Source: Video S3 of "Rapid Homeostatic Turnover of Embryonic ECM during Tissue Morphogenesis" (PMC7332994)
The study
The authors image fluorescently tagged basement membrane components in living Drosophila embryos, model their production and degradation, and test the model with in vivo labelling experiments.

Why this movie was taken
It is a labelling experiment on collagen IV. In a late-stage 17 embryo, hemocytes are driven (srpHemo-Gal4) to make mEos-ColIVα1, a collagen IV chain fused to a protein that 405 nm light switches from green to red fluorescence. The embryo is mutant for muscle myosin (Mhc1), so it does not twitch or hatch. A region at the surface of the ventral nerve cord (VNC) was photoconverted. Confocal view, sagittal in the matching figure, with anterior left and ventral up; the paper describes basement membrane on the VNC surface and in VNC channels. Top panel: non-converted mEos (green). Bottom panel: converted mEos (magenta). Clock is hours:minutes from photoconversion, −00:20 to 03:00; stacks about every 10 min. Scale not known.

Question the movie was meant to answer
What happens over time to the converted and non-converted collagen IV at the nerve cord after photoconversion?

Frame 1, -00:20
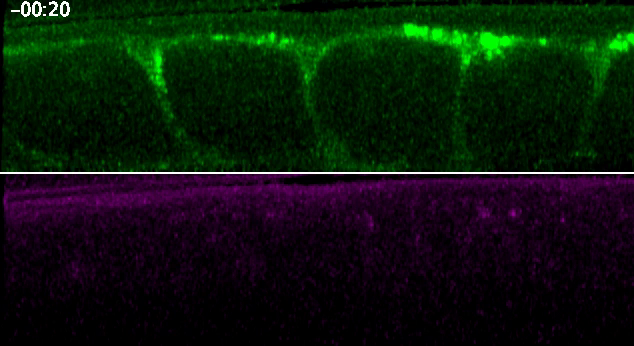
The ventral nerve cord is wrapped in a basement membrane, a thin sheet of laminin, collagen IV, perlecan and nidogen that supports the tissue and separates it from hemolymph. Nerve cord cells need not make the collagen: hemocytes, the fly's macrophages, supply about 70% of embryonic collagen IV and deposit it locally as they migrate over tissues, with little free collagen detected in the embryo's body cavity (PMC5714436). Here the driver restricts the tagged α1 chains to hemocytes, yet they form a continuous line along the ventral surface of the cord and dip inward at four regularly spaced channels, matching the segmentally spaced dorsoventral channels described there. The brightest clumps on the surface and at channel mouths are probably hemocytes loaded with newly made collagen, though thick matrix deposits could contribute.

Converting one surface patch will give its collagen a birth date. Loss of converted protein will report removal, by degradation or by movement away, while a rise in non-converted protein there will report new arrivals. Without muscle myosin the embryo cannot twitch, so the same patch can be followed for hours.

Twenty minutes before conversion, the matrix is already assembled and entirely unconverted as far as can be seen: the converted channel holds only diffuse background, probably largely autofluorescence, and a few faint specks that do not trace the cord surface or channels. Whether this matrix is static or constantly replaced cannot yet be told.

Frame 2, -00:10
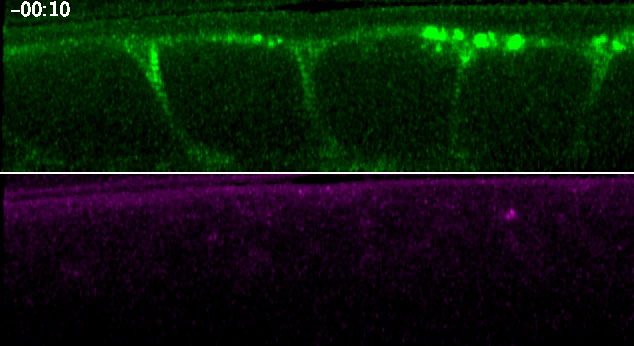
The collagen IV-rich clumps are rearranging along the cord surface while the matrix beneath them stays put, which strengthens the reading that they are hemocytes rather than thick deposits. In ten minutes, the large irregular mass near the third channel has resolved into several rounded bodies spread along the surface, and clumps have also shifted at the mouth of the fourth. Ten-minute sampling is too coarse to follow each body, so crawling and changes in cell shape cannot be separated. The surface line and all four channels keep their positions and roughly their brightness, as expected of an assembled network, though steady replacement would look the same.

The converted channel still traces no matrix, so the pre-conversion baseline holds. Its brightest speck lies at a clump in the non-converted channel, but equally bright clumps lack one, which argues against simple bleed-through. It is probably autofluorescent material inside a hemocyte, such as engulfed debris, or a little stray conversion.

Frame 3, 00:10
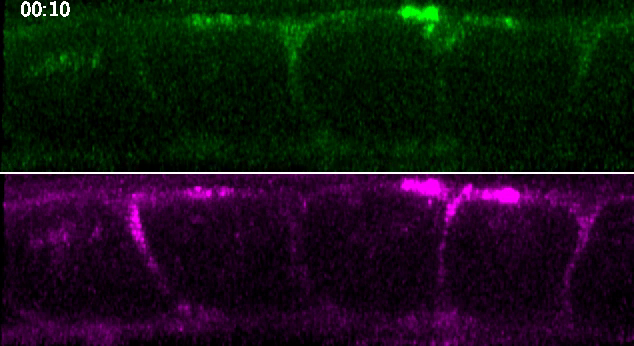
The collagen IV at the cord now carries a birth date: light, rather than cell activity, made most of this change by switching chains that were already in place. Converted collagen lines the first, third and fourth channels through much of the cord's depth, while non-converted signal falls by about four-fifths in the first and about half in the third's stem. It also falls by about a third in the second and fourth, so a changed focal plane may contribute. The earlier "one surface patch" was too narrow, since labelling reaches deep into these channels and faintly marks the dorsal side. The second channel gains only a faint converted line and stays mostly non-converted, probably because it received little light, and can serve as a comparison.

The probable hemocytes were labelled too. One body beside the third channel is now mostly converted, while its neighbour is bright in both forms, from incomplete conversion, cell movement or perhaps fresh synthesis. These cells could later release converted collagen, so their signal should be judged separately from the matrix. Ten minutes after conversion is too early to infer turnover.

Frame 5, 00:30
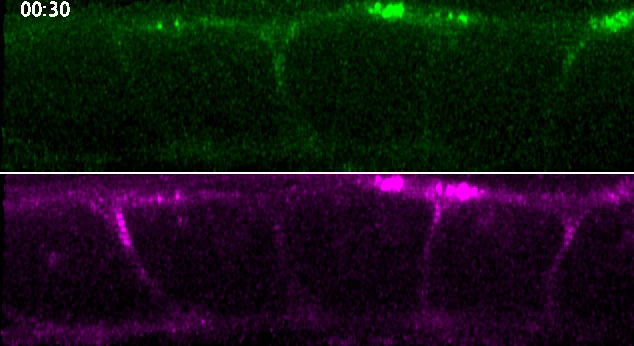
The hemocytes are now moving faster than the matrix beneath them is changing. A body rich in non-converted collagen IV appears beside the fourth channel between 00:20 and 00:30. It also carries some converted protein, though less than the bodies at the third channel, so it is probably a weakly labelled hemocyte that arrived from the edge of the illuminated region, along the surface or from another plane. Near the third channel, the more posterior labelled body has moved toward the mouth while its neighbour has moved anteriorly away from it. The channels themselves shift slightly together and keep their spacing, as expected of drift rather than cord shortening.

Converted collagen still lines the first, third and fourth channels, but their stems look slightly dimmer. This may be early removal, though bleaching or a small change in focal plane would also explain it. Non-converted collagen has not clearly refilled the first or third channel, so the newcomer is a possible source of unconverted protein, but its delivery to matrix is not yet visible.

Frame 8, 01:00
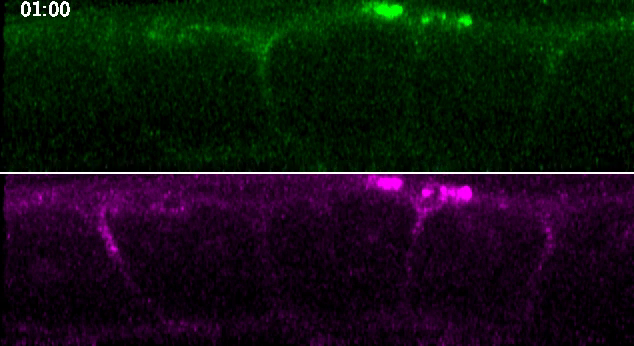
Converted collagen IV is now thinning out of the channel matrix, which makes early removal more plausible. From 00:30 to 01:00 the first channel's bright stem fades gradually, and the fourth channel and dorsal side also dim, while the second keeps its non-converted line. That comparison argues against a general loss of focus but cannot exclude bleaching, since the two forms bleach independently. The probable hemocytes stay bright, but their signal looks saturated, so they are a poor bleaching control.

Replacement is less clear. The first and third channels carry at most a faint non-converted trace, and the fourth shows no sustained gain. The newcomer beside the fourth moves posteriorly away from it by 00:40 and is out of view by 01:00, so no lasting deposit can be credited to it.

At the third channel's mouth, the labelled mass resolves into several rounded bodies above a forked matrix funnel, probably hemocytes separating or changing shape. All four channels shift anteriorly together, so this is drift.

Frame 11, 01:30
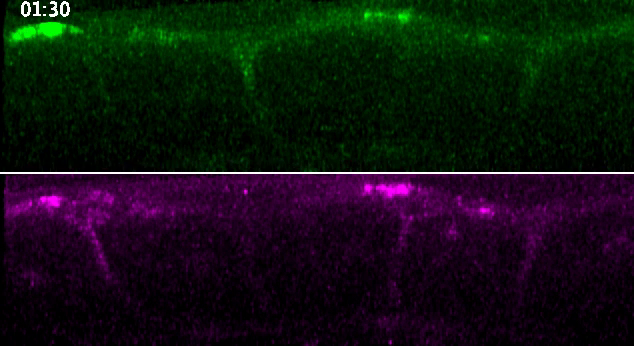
Converted collagen IV keeps leaving the first channel's matrix while probable hemocytes move over the cord. From 01:00 to 01:30 the first channel's converted lining dims by roughly a fifth and the dorsal trace nearly disappears. The third channel's stem becomes patchy, and the fourth changes little overall. Gradual loss from an intact scaffold would fit proteolysis or release of chains, but bleaching remains possible. The second channel's non-converted line holds its brightness or gains slightly, so a general loss of focus does not explain the first channel's fading.

The labelled bodies behind the third channel's mouth shift to its anterior side, beyond the common drift, as expected of crawling cells. A body rich in non-converted collagen appears just anterior to them at 01:10. By 01:20 another lies at the first channel's mouth, carrying both forms, and by 01:30 it sits anterior to it; it could be a labelled hemocyte that relocated or one that took up converted protein.

Non-converted surface matrix looks slightly more continuous around the third channel, but the first and third stems carry only the faint non-converted trace they had before, so replacement is still unproven.

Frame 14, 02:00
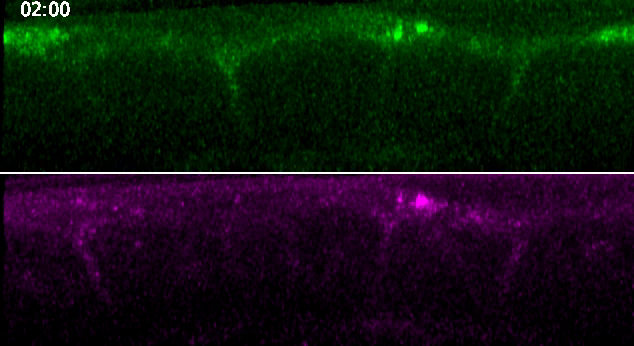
Matrix collagen IV is losing its converted label while hemocytes come and go above it. From 01:30 to 02:00 the converted linings of the first and third channels fade further, but the third's upper stem can still be traced. In the fourth, the converted lining dims only slightly, while its non-converted funnel persists and looks slightly clearer. Across these three channels about half of the converted signal seen soon after conversion now remains, while their non-converted signal is nearly level or falls less, so lost focus alone fits poorly. Continued removal with some fresh supply would explain this, although converted mEos may also be bleaching. The first and third stems keep a faint non-converted trace but show no convincing refilling.

Probable hemocytes keep trafficking along the cord. The labelled body between the third and fourth channels appears to move to the fourth's mouth by 01:40, spreads there at 01:50 and is largely gone by 02:00, leaving no obvious converted deposit. A mainly non-converted body shows between the second and third channels only at 01:50. The bright body near the first mouth leaves by 01:40; a diffuse, mainly non-converted patch occupies the surface just anterior to it from 01:50, either another hemocyte or new matrix. Non-converted surface signal is broader too, but so is converted haze, so a plane change may contribute.

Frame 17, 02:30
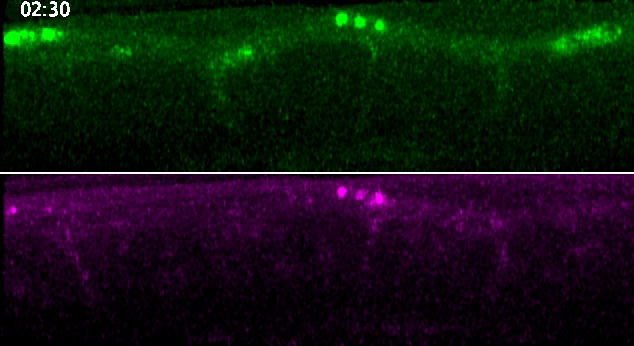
Non-converted collagen IV brightens at the third channel's mouth: a thin thread stands out there at 02:20 and 02:30, about twice as strong as at 02:00. It lies directly beneath bright hemocytes, so new deposition is plausible, but a cell process or a small focus change could also give it, and the deeper stem keeps only its earlier faint trace. The first channel's faint non-converted trace has not grown.

Converted collagen persists as faint lines in the first, third and fourth channels, all modestly dimmer. Non-converted signal in the second and fourth stems also dims by 02:30, so part of that last drop is probably optical. Converted specks flank the fourth channel's mouth at 02:10 and 02:20, where a labelled hemocyte had spread at 01:50; they could be cell remnants, a thin part of a cell or deposited protein.

The diffuse patch near the first channel's mouth was probably a hemocyte, not new matrix: it rounds into a compact mass by 02:10, then lies further anterior at 02:20. Three rounded bodies carrying both forms now sit at and anterior to the third mouth, and a body without obvious converted protein appears at the second. Hemocytes thus still hold plenty of non-converted collagen, a possible source for the matrix.

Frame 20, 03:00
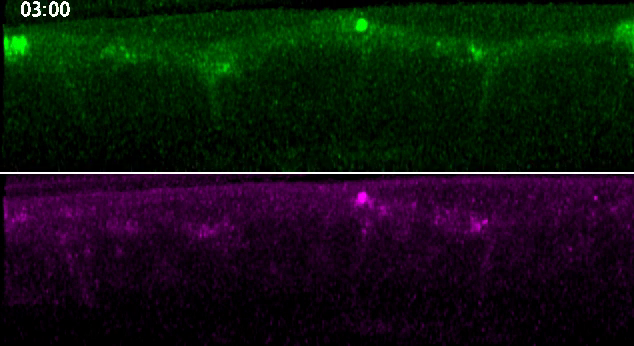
The nerve cord's channels now hold a clearly larger share of non-converted collagen IV, mainly because converted chains have gone while the non-converted trace stayed. The first channel's faint non-converted line, present since conversion, is slightly stronger from 02:40 to 03:00 beside the remaining converted lining, as expected if a few fresh chains join an existing network. The gain is small and could be optical. The fourth channel's funnel is also clearer, and its converted stem has dimmed further, though a compact body carrying both forms sits at its mouth at 03:00. The thread at the third channel's mouth is dimmer than at 02:30 but still detectable. Together this is compatible with turnover within hours, though focus and bleaching prevent a rate estimate.

Three hemocytes at the third mouth become one body carrying both forms after 02:40; the others left, merged or changed plane. Converted haze now marks the second mouth, perhaps brought by hemocytes or by released protein.

The fourth channel moves anteriorly most, the third and second less, and the first hardly at all, closing the first-to-fourth distance by about 3%. This is not simple drift; the cord is probably shortening slightly, as in the slow second phase of VNC condensation (PMC10390342), though tilt could contribute.

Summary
Collagen IV, which in the embryo is made mainly by hemocytes and deposited locally by them (PMC5714436), covers the nerve cord's ventral surface and lines four channels crossing it. Before conversion (−00:20 to −00:10) this matrix is continuous and unconverted. At 00:10, light has switched much of the collagen in the first, third and fourth channels; the second stays mostly non-converted. The converted lining then fades at similar pace in all three while the channels persist: about 70% of its early signal remains at 00:40–01:00, about half at 01:40–02:00, and a quarter to a third, as faint lines, at 02:40–03:00. This fits chains leaving, by proteolysis or release, from a scaffold that remains in place.

Non-converted collagen hardly refills. A faint line stays in the first channel throughout and is only slightly stronger at 02:40–03:00; the fourth channel's funnel persists. A thread at the third channel's mouth is clearest at 02:20–02:30 and dimmer afterwards. Bright bodies, probably hemocytes, move along the surface throughout. Some carry both forms, making them possible suppliers, but no deposition is seen directly.

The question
Partly. Converted collagen IV is progressively lost from the channels over three hours, clearest between 00:10, 01:00, 02:00 and 03:00. Non-converted collagen stays nearly level in the first and fourth channels and falls by a quarter to two-fifths in the third and second, while surface signal broadens. The balance therefore shifts toward non-converted protein. Together this is compatible with turnover within hours, with old chains removed and some new ones added. Loss is better supported than replacement. The second channel's non-converted decline shows that depth, focus or bleaching could account for some of the fading, and bleaching of converted mEos was not measured. The converted signal halves in roughly 1.5–2 hours, but this is an apparent fading time, not a half-life of the protein, and the movie does not separate degradation from release.

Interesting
1. Probable hemocytes still patrol the cord surface, and a few hold converted collagen to 03:00, although the area of brightest converted signal shrinks greatly while the non-converted area stays nearly level. Labelled cells may leave, dilute or export converted collagen, or some may take up old matrix. Confidence is high for movement, low for uptake. Test: add a hemocyte membrane marker, convert matrix only, and look for converted protein inside cells, with and without blocked endocytosis.

2. The first, third and fourth channels lose converted signal by similar fractions despite very different starting brightness and hemocyte traffic. Removal may be a general property of the matrix rather than set by local hemocyte contact, though shared bleaching would look the same. Confidence is moderate for the similarity, low for the cause. Test: convert channels equally in many embryos, normalise to a bleaching control, and compare with protease inhibition.

3. From 01:00 to 03:00 the first and fourth channels draw about 5% closer together, so the cord may be condensing while its collagen turns over. Turnover might let the sheath remodel without tearing. Confidence is moderate for the approach (tilt could contribute), low for the link. Test: track channels in three dimensions while blocking collagen degradation or secretion.

